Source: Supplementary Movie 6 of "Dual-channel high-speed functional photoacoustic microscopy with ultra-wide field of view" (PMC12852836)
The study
The authors build a photoacoustic microscope in which one spinning hexagon mirror steers two laser beams, and test it on zebrafish larvae, mouse ears and whole glassfrogs (Hyalinobatrachium fleischmanni).

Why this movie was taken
It belongs to the blue light test (455 nm LED, a stimulation event of 10 min) on a living glassfrog. No dye is used: pulses at 532 and 558 nm are absorbed by haemoglobin, and comparing them gives oxygen saturation (sO2). Left: whole-body blood perfusion, grey scale 0 to 1. Middle: sO2 of the same body, colour scale from blue (0.2) to red (1). Top right: close-up sO2 views labelled "Main vein" and "Lung". Bottom right: a plot of average sO2 (%) against time for whole body, lung and main vein, on an axis of about 15 min. A full-field scan takes about 15 s. No clock is printed; when the light is switched on is not marked in the frames seen. Scale bar length is not given (2 mm in the related figure).

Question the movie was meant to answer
Do blood perfusion and oxygen saturation differ before and after blue light stimulation, and if so where and when?

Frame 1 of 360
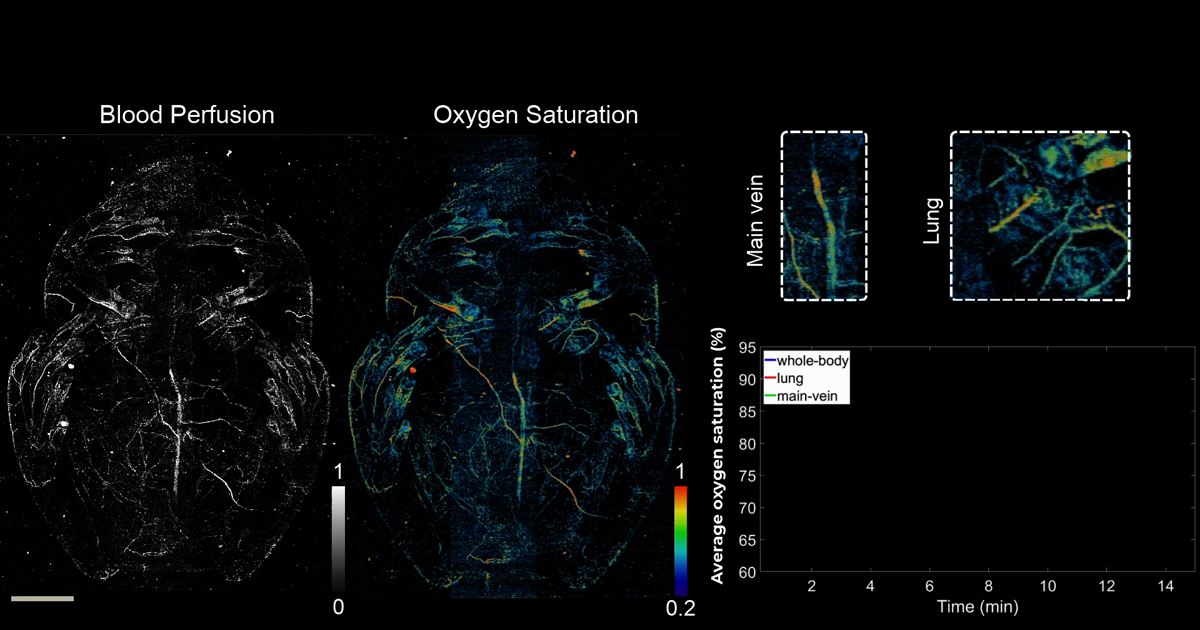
The glassfrog's circulation is being read through the haemoglobin in its own red cells, which reports both where blood is and how much oxygen it carries. In frogs generally, lungs and moist skin both load oxygen, and a heart with a single ventricle sends partly mixed blood to the body, so venous blood draining skin can be fairly rich in oxygen. This species is also known to pack most of its red cells into the liver during sleep and release them on waking.

The experiment asks whether blue light shifts this supply. Light could act through eyes and arousal, through skin photoreceptors, or directly on vessels, where blue light relaxes smooth muscle in other animals; heating is another possibility.

For now, red cells fill many superficial vessels: parallel vessels along the folded limbs, fine trunk branches, and a thick midline vein, probably the ventral abdominal vein. That vein is at intermediate saturation, higher toward its head end, while oblique trunk vessels and some near the lung are richer, perhaps arteries or skin-draining veins. The fine background reads low, though weak signal makes saturation there less certain. The plot is still empty, so this is the starting pattern, with no response to judge yet.

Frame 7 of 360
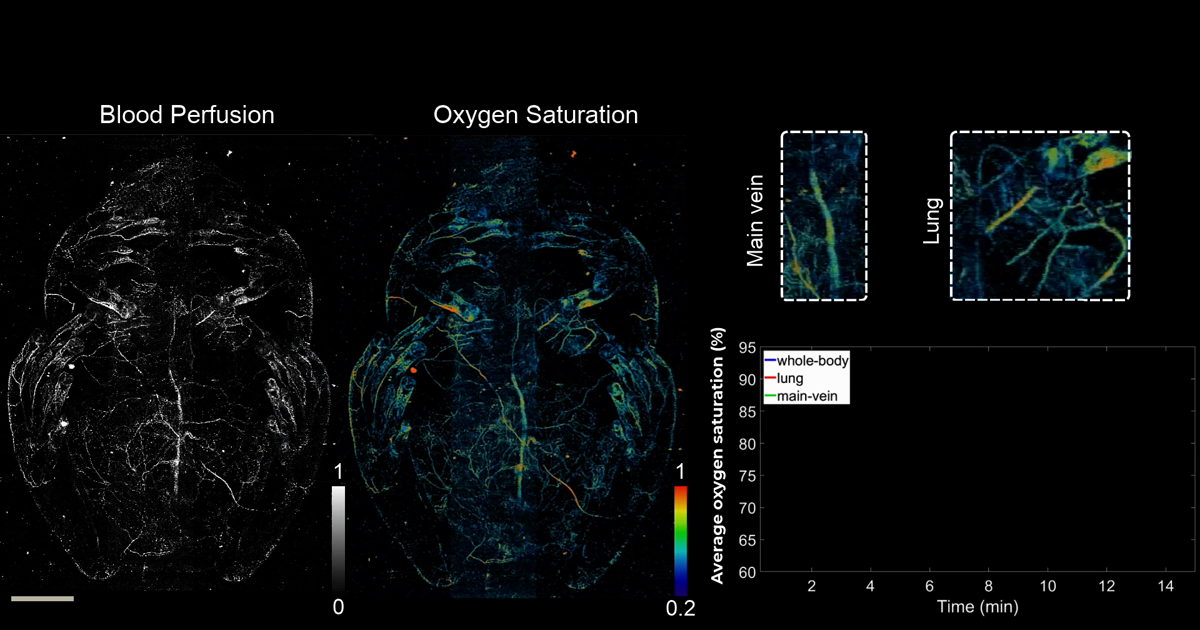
The frog's red cells now show up in slightly more small vessels on the belly. Between one whole-body scan and the next, probably about 15 s, fine branches become a little more numerous there and near the lung, while the midline vein's headward half and much of the long oblique trunk vessel give a weaker signal. Precapillary arterioles may have relaxed and let red cells into more skin and body-wall capillaries. The gain is small and uneven, however, and a breath or posture shift could also have brought a shallower layer into focus and dimmed the deeper vessels, so one step cannot establish recruitment.

The vein's head end loses its high saturation and now matches the rest, so that earlier difference was not a fixed feature. It may have been a passing stream of oxygen-rich blood from a tributary that had not yet mixed. The short rich vessel by the lung and the oblique one lower on the trunk stay rich, arguing against body-wide desaturation. The plot is still empty and the light's timing unknown, so this cannot be called a light response.

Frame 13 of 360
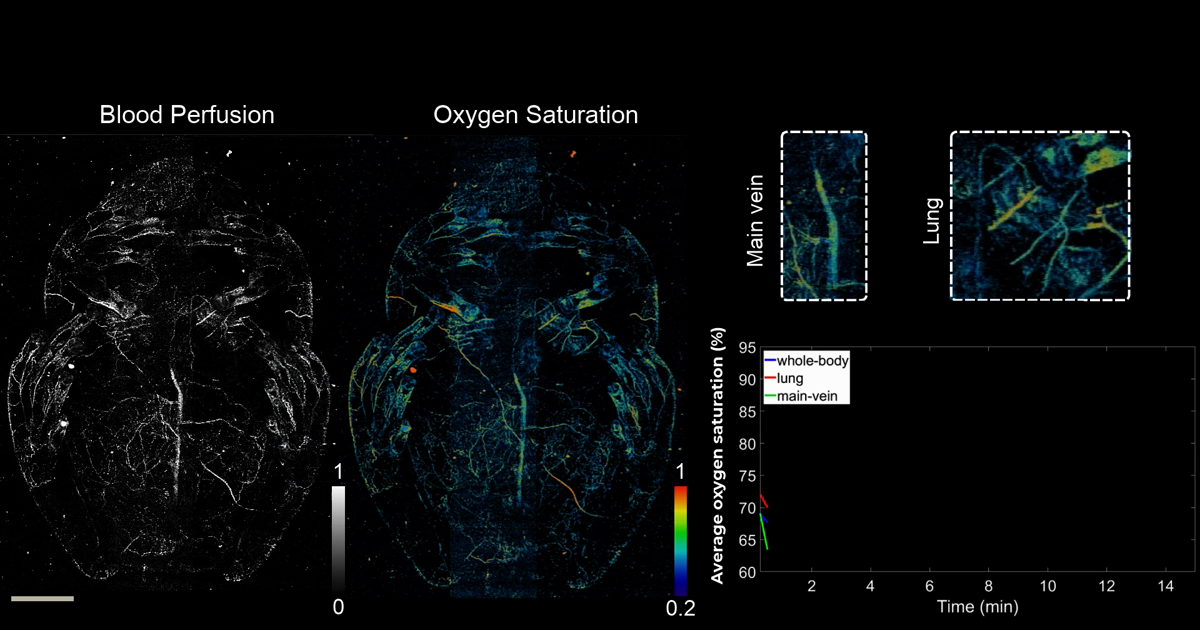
The frog's venous blood gave up oxygen between the first two scans, while lung blood changed less. This is the third scan but each curve has only two points, so the plot runs one scan behind the images. Its first segment, about 69% to 63-64% in the main vein and 72% to 70% in the lung, therefore matches the moment the vein's head end lost its rich blood. If flow through upstream tissues slowed, each red cell would lose more oxygen before reaching the vein. Less oxygen-rich skin drainage would do the same, and the lung's two-point drop may be ordinary fluctuation.

In the new scan, the vein's head end regains signal and part of its high saturation, while the belly's fine vessels stay about as numerous. The dip therefore already seems to be reversing, and the earlier dimming of the vein looks like a breath or posture shift. The lung vessels also rearrange around the short vessel, which stays rich. Breathing or lung inflation probably moves these vessels through the imaged depth, so their regional averages may partly reflect which vessels are sampled. With the light's timing unmarked, this is best treated as early variability.

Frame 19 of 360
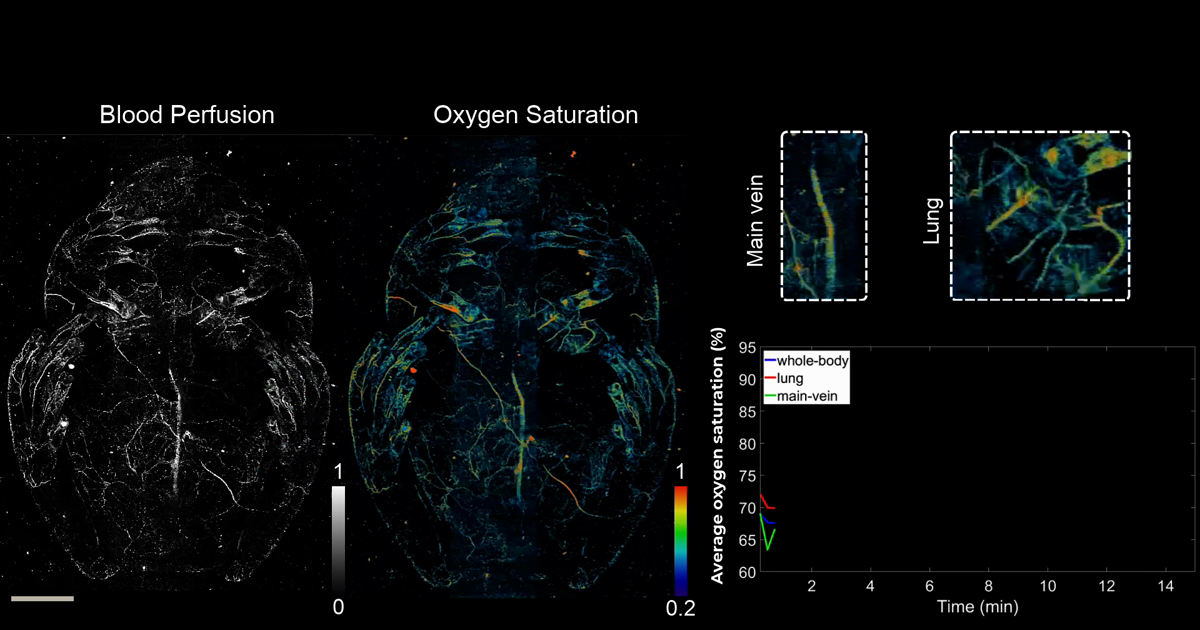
The frog's venous blood keeps regaining the oxygen it lost. The newly plotted rise of the main vein, from about 63-64% to 66-67%, belongs to the previous scan, when its head end recovered signal. In the newest scan rich blood spreads along much of the vein's headward half, so the recovery has probably gone further. Lung and whole-body averages held near 70% and 68%. A drop that reverses within one or two scans fits brief changes in flow or mixing better than sustained extra oxygen use by the tissues, and supports treating it as variability.

A small, highly saturated spot has also appeared beside the vein, where the long oblique trunk vessel reaches it. If that vessel is a skin-draining tributary, its blood may enrich the vein downstream, since ventral abdominal veins in frogs carry blood headward. It could instead be an artery crossing over. The return of rich blood headward suggests recurring streaming.

Lung vessels bend and look locally richer, so breathing or posture probably still alters which vessels are sampled. No light response can be identified.

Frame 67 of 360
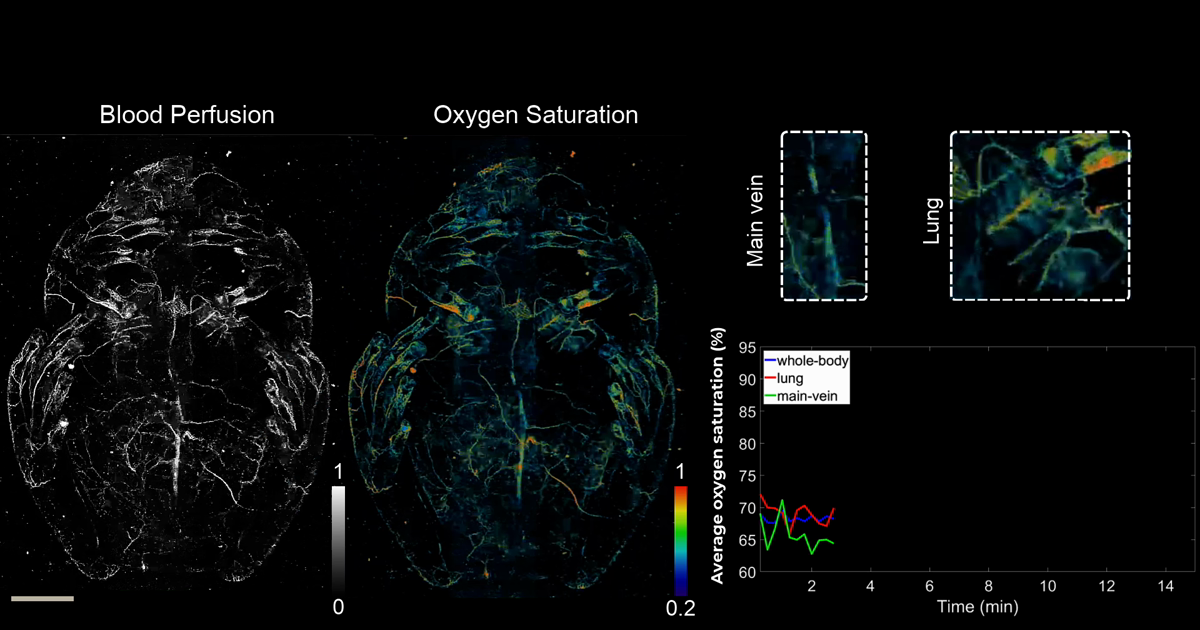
The frog's red cells fill more of its superficial vessels, while the oxygen carried per cell barely changes. Over about 2 min, vessels near the forelimbs, along the limbs and across the belly become denser, and the imaged vessel area grows by roughly 40%, yet the whole-body average stays near 68%. The snout network about doubles within a single scan, but limb and chest vessels fill over many scans. That slow part fits arteriolar relaxation, or red cells released from the liver during arousal, better than the single breath or shift I favoured for the early mesh. A slow change in posture or focus remains possible.

The main vein's brief peak near 71% belongs to the scan in which rich blood lay along its headward half. It then settles around 63-66%, mostly below the lung's 66-70%. Its venous blood probably now contains less oxygen-rich skin drainage or has given up more oxygen upstream. In the latest scan, the vein's headward half thins and breaks up, while the neighbouring oblique vessel loses only its headmost stretch. The trunk wall may have moved, although poor filling could contribute. A blue-light cause cannot yet be assigned.

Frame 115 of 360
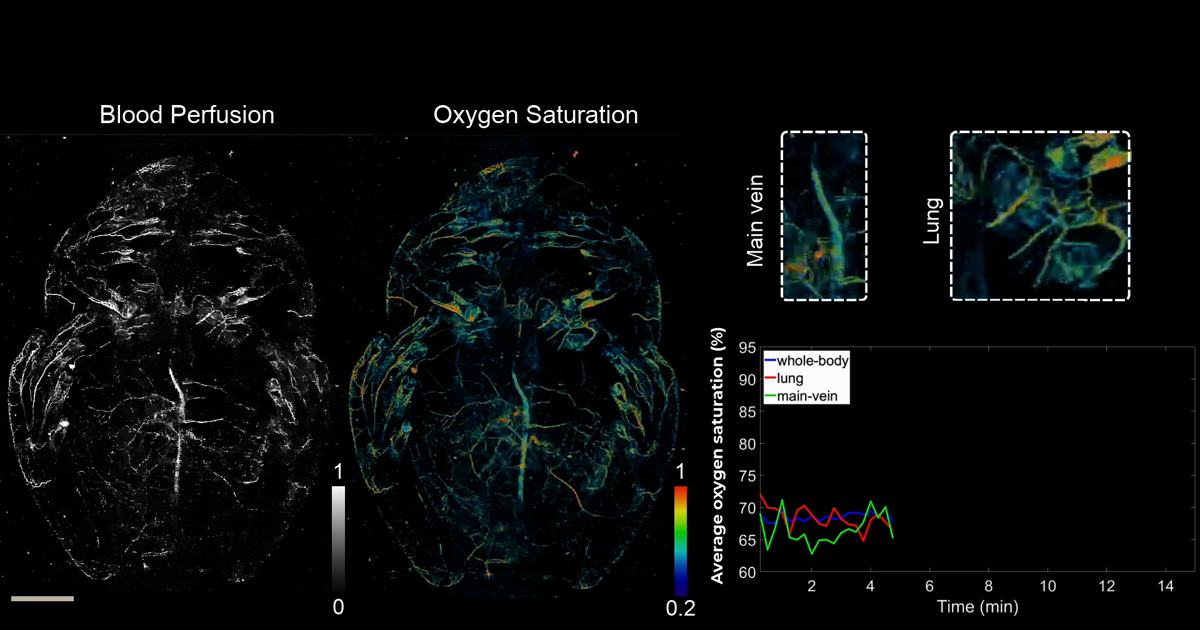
The frog's venous blood becomes richer for about two minutes, then loses the gain within one scan. The main vein climbs from about 64-65% to 71% at 4 min, stays near 68-70%, and falls back to about 65%. More oxygen-rich skin drainage, or faster flow leaving less time for extraction, could raise it. Richer patches and side branches appear beside the vein at the peak, favouring the first, though they may also enter the measured area. The peak only matches the one near 1 min, and the whole-body average stays within about 67-70%, so this is not a clear light response.

The lung average dips to about 65% while the vein is rising, so lung loading alone cannot explain the climb. A curved lung vessel becomes more complete, probably as inflation changes which vessels are sampled. The vein's headward half reappeared within about two scans, favouring trunk movement over lasting poor filling. Superficial filling peaks near 3.5 min and then shrinks by about a quarter, with the snout and one set of limb vessels losing most, which weakens my suggestion of sustained red-cell release.

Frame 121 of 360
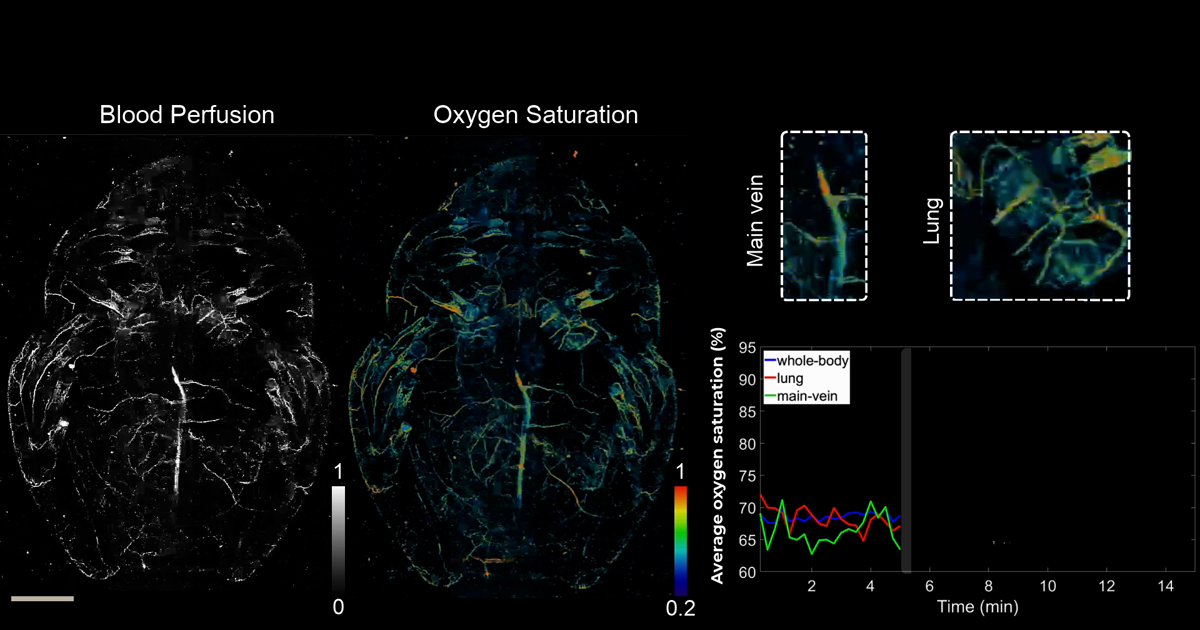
The frog has reached the end of its unstimulated baseline, and this scan is probably the first of the stimulus. A shaded band opens on the plot at about 5 min, with 10 min left on the axis, so it probably marks the blue light. Because the plot runs one scan behind, the last points at 5 min belong to the previous scan: whole body about 69%, lung 67% and main vein 63-64%, all within their earlier ranges. The new scan is the twenty-first at 15 s each, so it falls just inside the band and its averages are not yet drawn.

The vein's headward end has become very rich just beyond a side branch, while the rest stays intermediate. If flow is headward, an oxygen-rich stream may be entering there, but the branch itself looks less rich. The rich spots beside the vein fade.

Superficial filling shrinks at the same time: snout vessels lose about two thirds of their imaged area, limb vessels thin, and belly branches rearrange. A light-evoked startle, with skin vessels constricting or the head moving out of focus, could do this. Similar swings occurred before the light, so a spontaneous breath or posture shift remains possible.

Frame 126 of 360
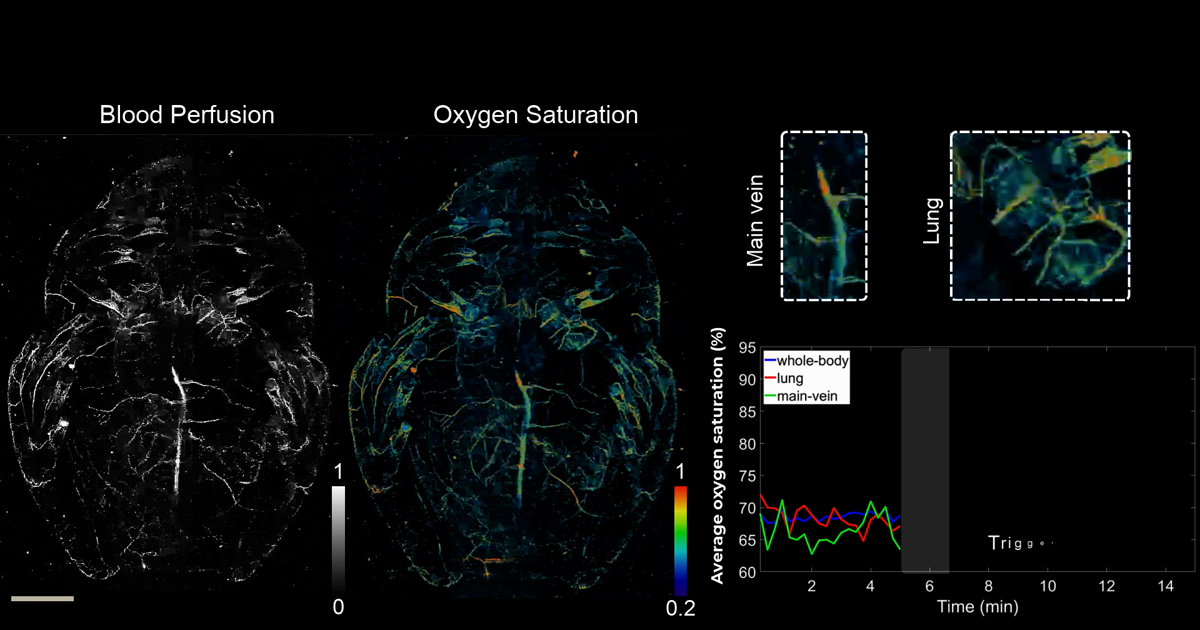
The frog's circulation shows no new behaviour here: the same vessels hold the same red cells and saturation, and the three curves still end at 5 min. The movie is holding the last scan while the shaded band widens and a label beginning "Trigg" appears, so the stillness is not a pause in blood flow. The label supports reading the band as the light period, and the band's widening is animation, not measured time.

The held scan, one step later than the last plotted point, is probably the first under the light. Its rich vein head end and faded snout could therefore be early light effects, though neither is unlike what the frog did before.

The unstimulated frog sets the yardstick: the main vein wandered between about 63% and 71%, the lung between 65% and 72%, and the whole body only between 67% and 70%. A convincing light response should leave these ranges and persist over several scans, with the steady whole-body average the most sensitive test.

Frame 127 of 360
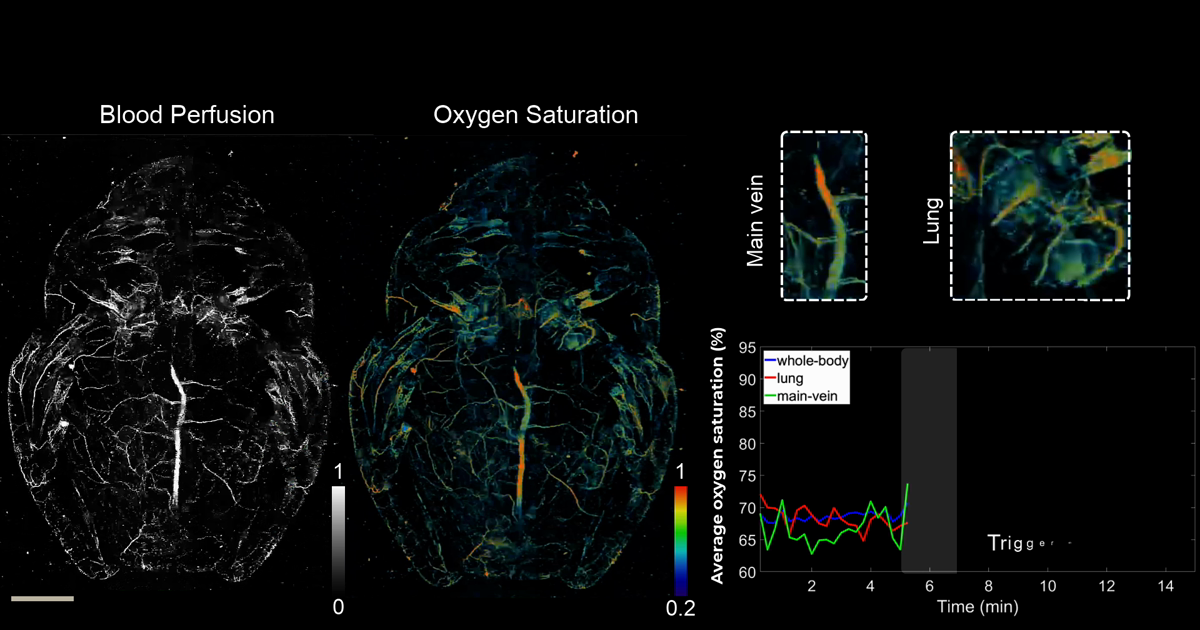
The frog's venous blood became richer in the first scan under the light, before its superficial vessels filled. The newly drawn points at 5.25 min, main vein about 74% and whole body about 70-71%, belong to the previous scan, when only the vein's head end was very rich and the surface was at its sparsest. Both exceed their baseline ranges, while the lung stays near 67-68%.

The new scan shows the filling begin. Red cells return to more belly branches and to vessels beside the lung, limb vessels gain slightly, the snout stays sparse, and the midline vein looks broader. Relaxed arterioles could raise flow so that tissues extract less oxygen per red cell; added skin drainage would also enrich the vein without changing the lung. Such speed fits direct photorelaxation or a nervous arousal response better than gradual heating. Red cells released from the liver could add to the filling.

The vein is now rich at its headward end and along its tailward half, but less so between, where side branches join. Poorer tributary blood could lower the middle, but cannot by itself explain rich blood again further headward; a rich tributary, or a change in the vein's depth, is needed. Persistence is the key test.

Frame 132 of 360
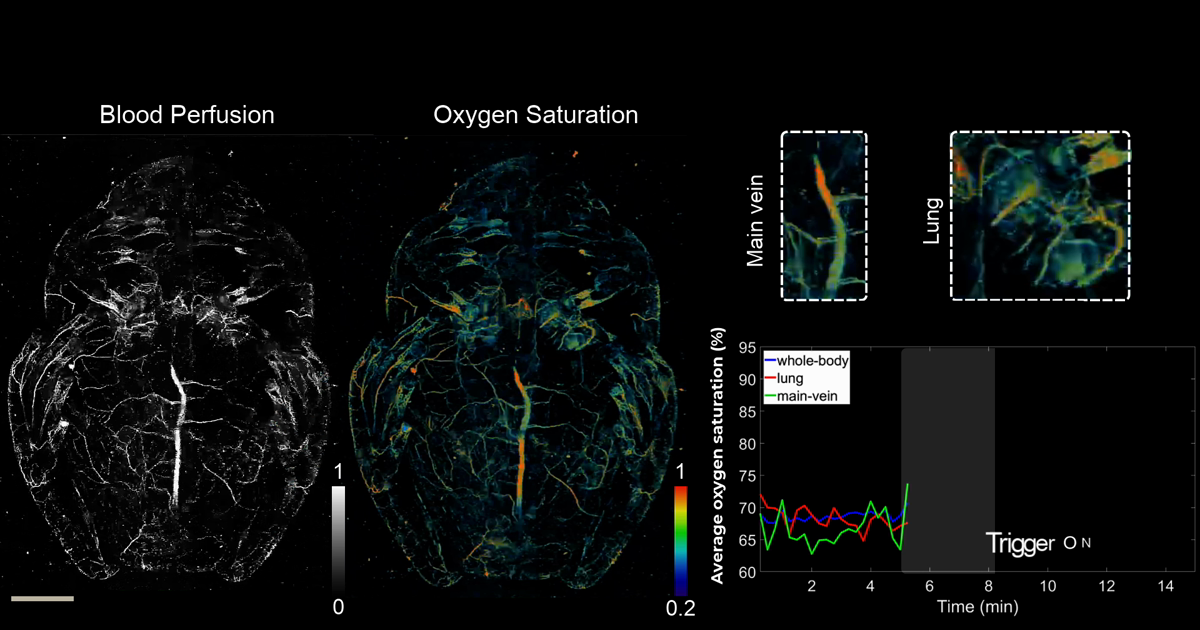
The frog's circulation shows nothing new here: every vessel and all three curves are held from the second scan in the light, at about 5.5 min, with the plot still ending at 5.25 min. This stillness says nothing about whether the richer venous blood lasts. The label now reads "Trigger ON", which confirms that the shaded band is the light period. Because the band starts at about 5 min, the main vein's average rose to about 74% within roughly one scan of the light coming on, and vessels began to fill in the next.

That timing makes a light-linked cause more likely, but it cannot separate vessel relaxation from arousal or a startle movement. If arterioles have relaxed, the belly network should stay filled and venous and whole-body saturation should stay above baseline over the next scans. A startle or posture shift would more likely fade or rearrange the vessels again, as happened before the light.

